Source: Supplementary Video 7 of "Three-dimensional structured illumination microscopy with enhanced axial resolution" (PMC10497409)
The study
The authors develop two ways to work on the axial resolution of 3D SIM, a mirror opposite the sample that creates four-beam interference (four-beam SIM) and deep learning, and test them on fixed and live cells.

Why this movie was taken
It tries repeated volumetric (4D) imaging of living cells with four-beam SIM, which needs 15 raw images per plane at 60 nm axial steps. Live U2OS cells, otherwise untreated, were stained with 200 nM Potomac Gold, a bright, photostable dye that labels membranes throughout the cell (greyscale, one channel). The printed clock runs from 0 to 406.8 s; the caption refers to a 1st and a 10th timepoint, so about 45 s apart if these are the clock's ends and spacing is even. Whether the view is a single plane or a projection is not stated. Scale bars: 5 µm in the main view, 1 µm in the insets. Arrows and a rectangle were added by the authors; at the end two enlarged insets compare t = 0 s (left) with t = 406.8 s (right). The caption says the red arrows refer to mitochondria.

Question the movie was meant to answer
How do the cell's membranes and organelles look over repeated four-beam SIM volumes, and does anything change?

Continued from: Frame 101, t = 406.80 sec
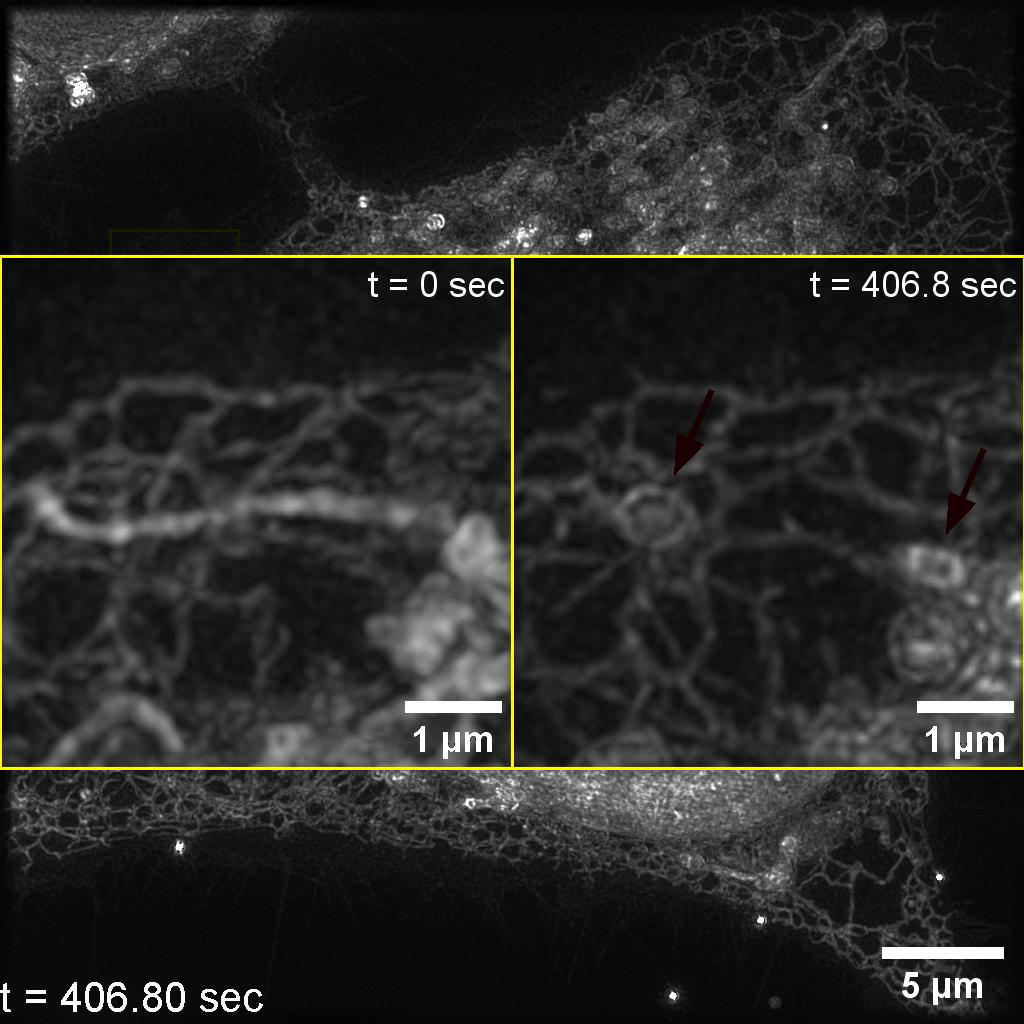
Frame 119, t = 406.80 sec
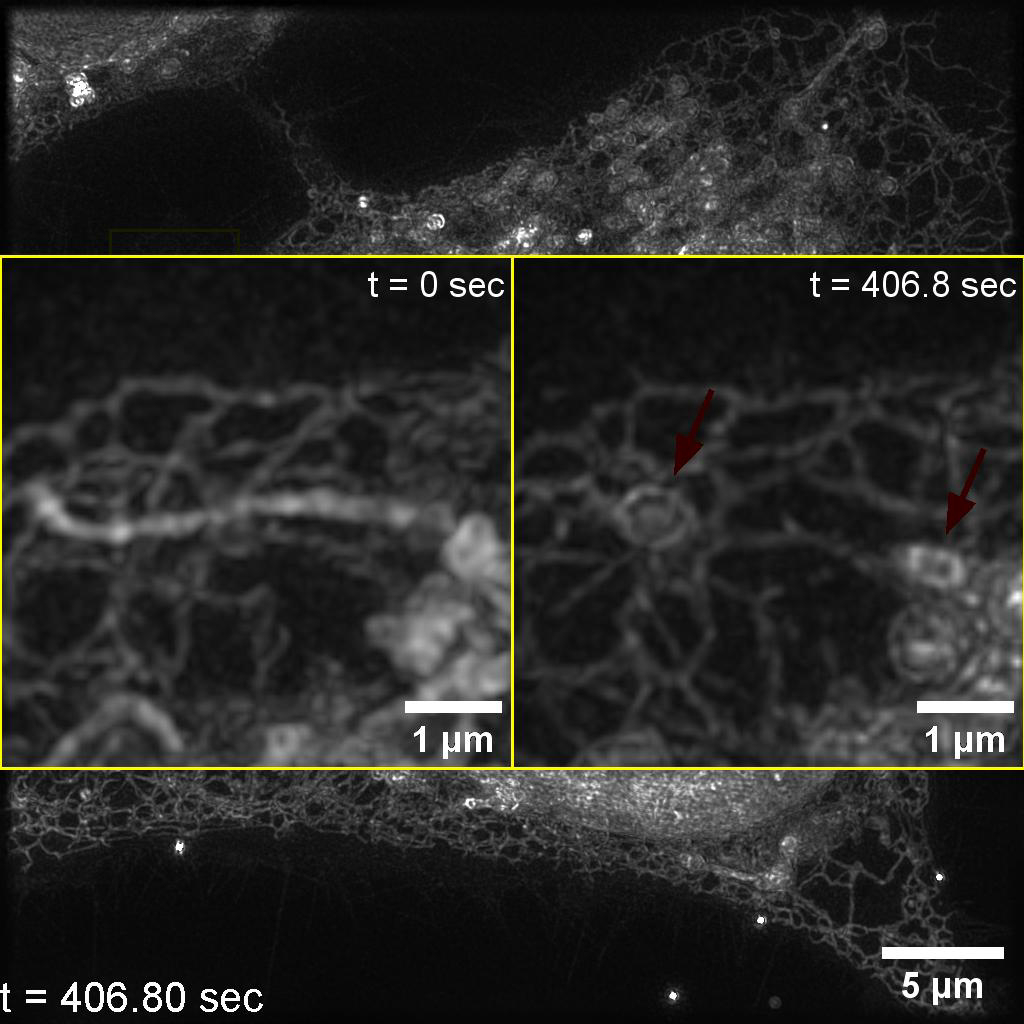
The cell adds no new biology here: both panels are fixed timepoints, and every organelle holds its place while only the authors' arrows brighten and fade.

The held comparison does let me test swelling more carefully. Bodies wider than the thread do not alone prove swelling, because a tube that simply gathers into balls also widens. A thread about 4.5 µm long and 0.2 to 0.25 µm wide encloses roughly 0.15 to 0.2 µm³. If round in depth, the two marked bodies enclose about 0.2 µm³ measured between the middles of their rims, and about twice the thread's volume measured by outer edges in both panels. Water uptake is therefore plausible but not settled, because the thread's width is near the resolution limit and depth is unseen.

A faint strand also runs from near the left body to the right one. It keeps to the line of the thin bridge that joined the two swellings at 181 s, which favours a remaining mitochondrial bridge, like those in pearled mitochondria of other cells. It is no brighter than nearby ER, however, and an ER tubule could lie there, so complete division remains unproven.

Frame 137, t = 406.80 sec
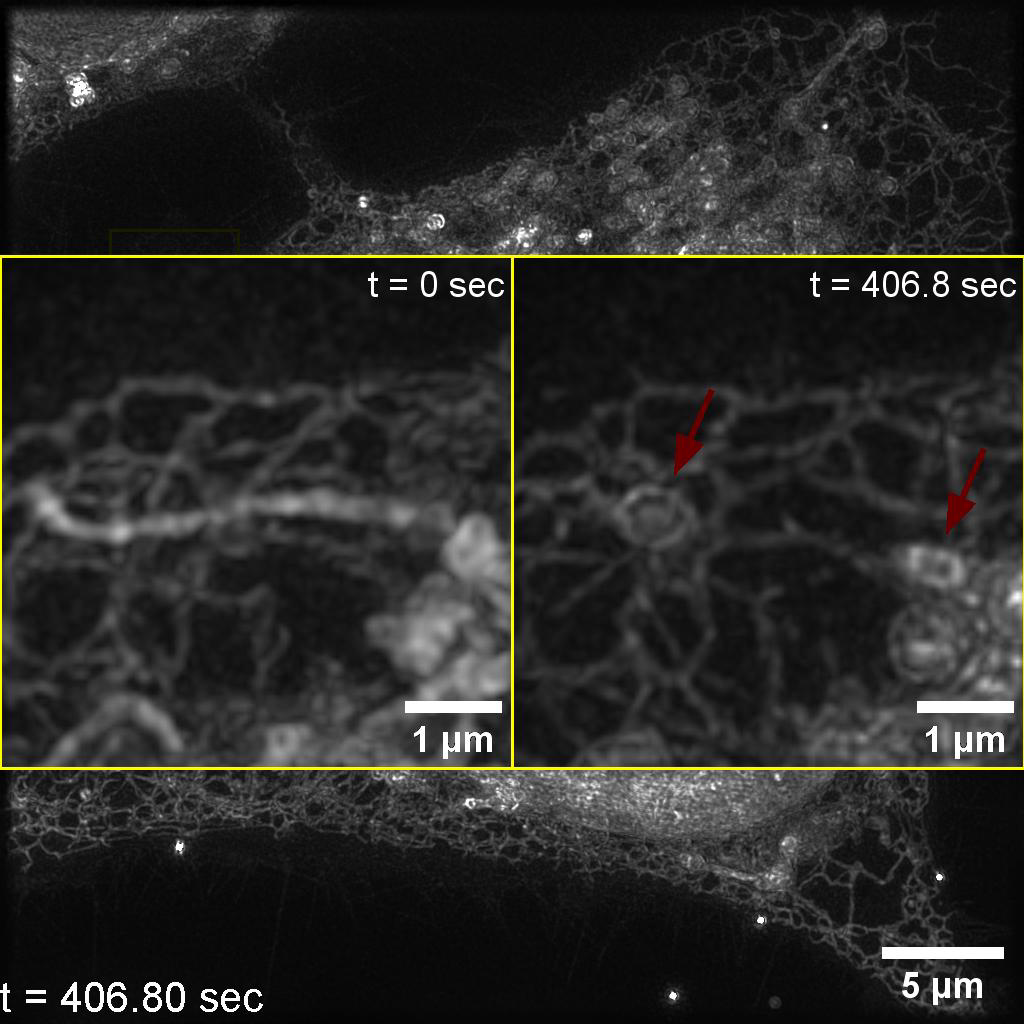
The cell shows no new biology here: both panels are still fixed timepoints, and the ER and mitochondria hold exactly their positions while the authors' arrows pulse.

The comparison does offer a useful internal control. The ER tubule nearest the cell edge follows nearly the same course at 0 and 406.8 s, so this region has not slid away, and a large shift in viewing level is unlikely. The thread's loss therefore looks like a real mitochondrial change amid an ER that only partly rearranges.

The mitochondrial membrane signal gives no clear sign of having been lost. The thread at 0 s is about twice as bright as nearby ER tubules; at 406.8 s the left body's rim is still nearly twice as bright as the ER, and the right body's rim about three times, while the ER itself is about a fifth dimmer. Some fall at the left rim is expected from shape alone, because a thread near the resolution limit blurs its two walls into one line, whereas the rim of a ring shows one wall. The dye therefore does not show whether cristae were disordered or membrane potential fell; that needs a potential or inner-membrane reporter.

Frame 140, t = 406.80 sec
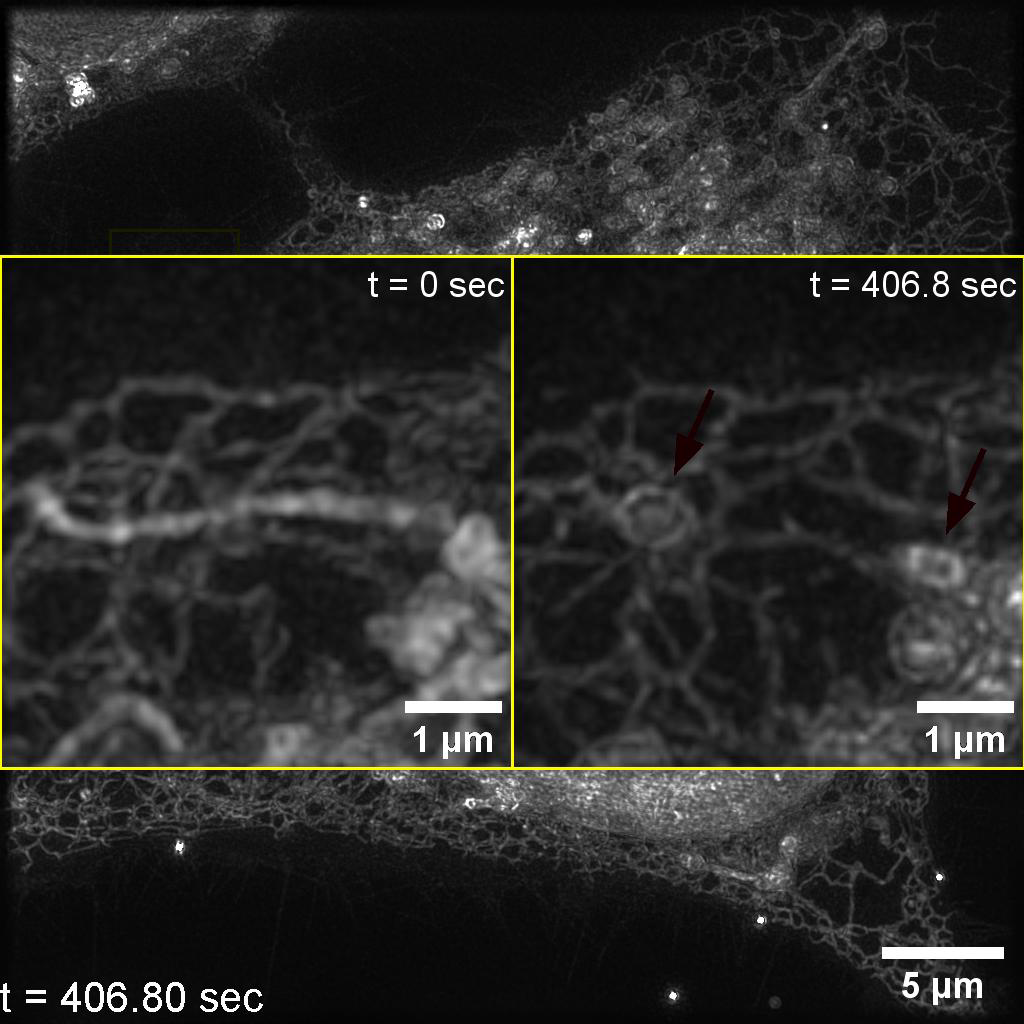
The cell shows no new biology here: both panels remain fixed timepoints, and the ER and mitochondria hold exactly their positions while only the authors' arrows fade.

The two panels alone would leave the marked mitochondria's ancestry open. At 0 s a compact, bright body already sits at the thread's inner end, beside the crowded cytoplasm, and the right-hand mitochondrion at 406.8 s lies only about half a micrometre from both. The timepoints between them favour the thread: its inner part beads by 135 s, stands as a short bright rod by 226 s and hollows into the right-hand ring by 271 s, while separate rounded bodies occupy the crowded border where the compact one lay. The left body forms from the thread's outer end by 181 s. Both marked mitochondria are therefore probably descendants of one thread, although 45 s steps leave some room for material joining or leaving at its crowded inner end.

Loss of the thread by beading and rounding is well supported; fission, the amount of swelling and light damage remain interpretations that this movie cannot settle.

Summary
Potomac Gold stains this U2OS cell's membranes generally, so its organelles are told apart by shape. At 0 s the ER forms a joined network of tubules, and slender mitochondria crowd beside the nucleus and reach into the thin edge. By 45 s some vesicles have shifted while others stay put, and a few threads end in small rings. Many threads remain at 90 s, though some have thickened; rounding is widespread by 135 s, and by 181 s pale-centred and ring-like bodies crowd the cytoplasm. The long thread in the boxed edge pearls: it bulges and beads by 135 s, and by 181 s two swellings are joined by a thin strand, which then round up in place. A bent mitochondrion below the nucleus carries bulbs by 181 s and shortens one arm by 271 s. The mitochondria show no recovery by 406.8 s, although a few remain elongated. The ER rearranges locally but stays connected, and the nuclear outline is broadly stable; the alternating texture over the nucleus is probably a changing view of its surface, since ER at the upper-left edge dims whenever speckle appears. Light stress on dye-loaded membranes is the likeliest cause, from other work (PMC11853634, PMC9907107), but is untested here; complete fission is unproven, and swelling is likely but not settled.

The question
The movie answers this largely for shape and not for cause. The ER network, many mitochondria and vesicles remain distinguishable in the thin parts of the cell across the series, and the mitochondria clearly change. They go from threads at 0 s to rounded bodies by 181 s, and the insets show the endpoint at 406.8 s: a thread about 4.5 µm long is replaced by two hollow-looking mitochondria, which the timepoints between trace to its two ends. Beside and over the nucleus, crowding and probable motion errors limit the reading. The cause is not answered, because there is no matched unilluminated or lower-dose control. In the paper's low-signal recording of a Tomm20-GFP U2OS cell, mitochondria keep short tubular shapes for about 18 minutes; this fits a dose or dye effect, but label and processing differ. About 45 s sampling cannot follow individual vesicles or the moment of fission, and an unstated view leaves depth unclear.

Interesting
1. Mitochondria respond unevenly: most round up, while a few, such as the straight one near the far cell edge, stay elongated, although a rounded body forms at its inner end. Tension along it, differences in potential or dye load, or cytoskeletal attachment could protect it. I am confident of the unevenness, not the reason. Image a potential reporter with a microtubule label, varying light dose and dye, with unilluminated controls.

2. Pearling comes before rounding, so separate-looking bodies need not mean fission. A faint strand stays on the line of the earlier bridge but is no brighter than ER. Swelling probably contributes: a lone rod about 1.8 µm long became a ring about 0.8 µm across, enclosing at least about twice the volume if round in depth, while the marked pair gives between little change and about twofold. I am confident of the pearling, moderately of swelling, and unsure of division. Follow matrix and outer-membrane markers faster, measure volume, and block Drp1.

3. ER tubules persist beside altered mitochondria, which suggests selective damage. The ER mesh below the nucleus along the cell edge looks slightly more open by 90 s, but the neighbouring stretch does not change clearly, so opening is weak evidence of remodelling. I am fairly sure of continuity. Use ER, contact-site and calcium reporters, and photobleaching recovery to test continuity.

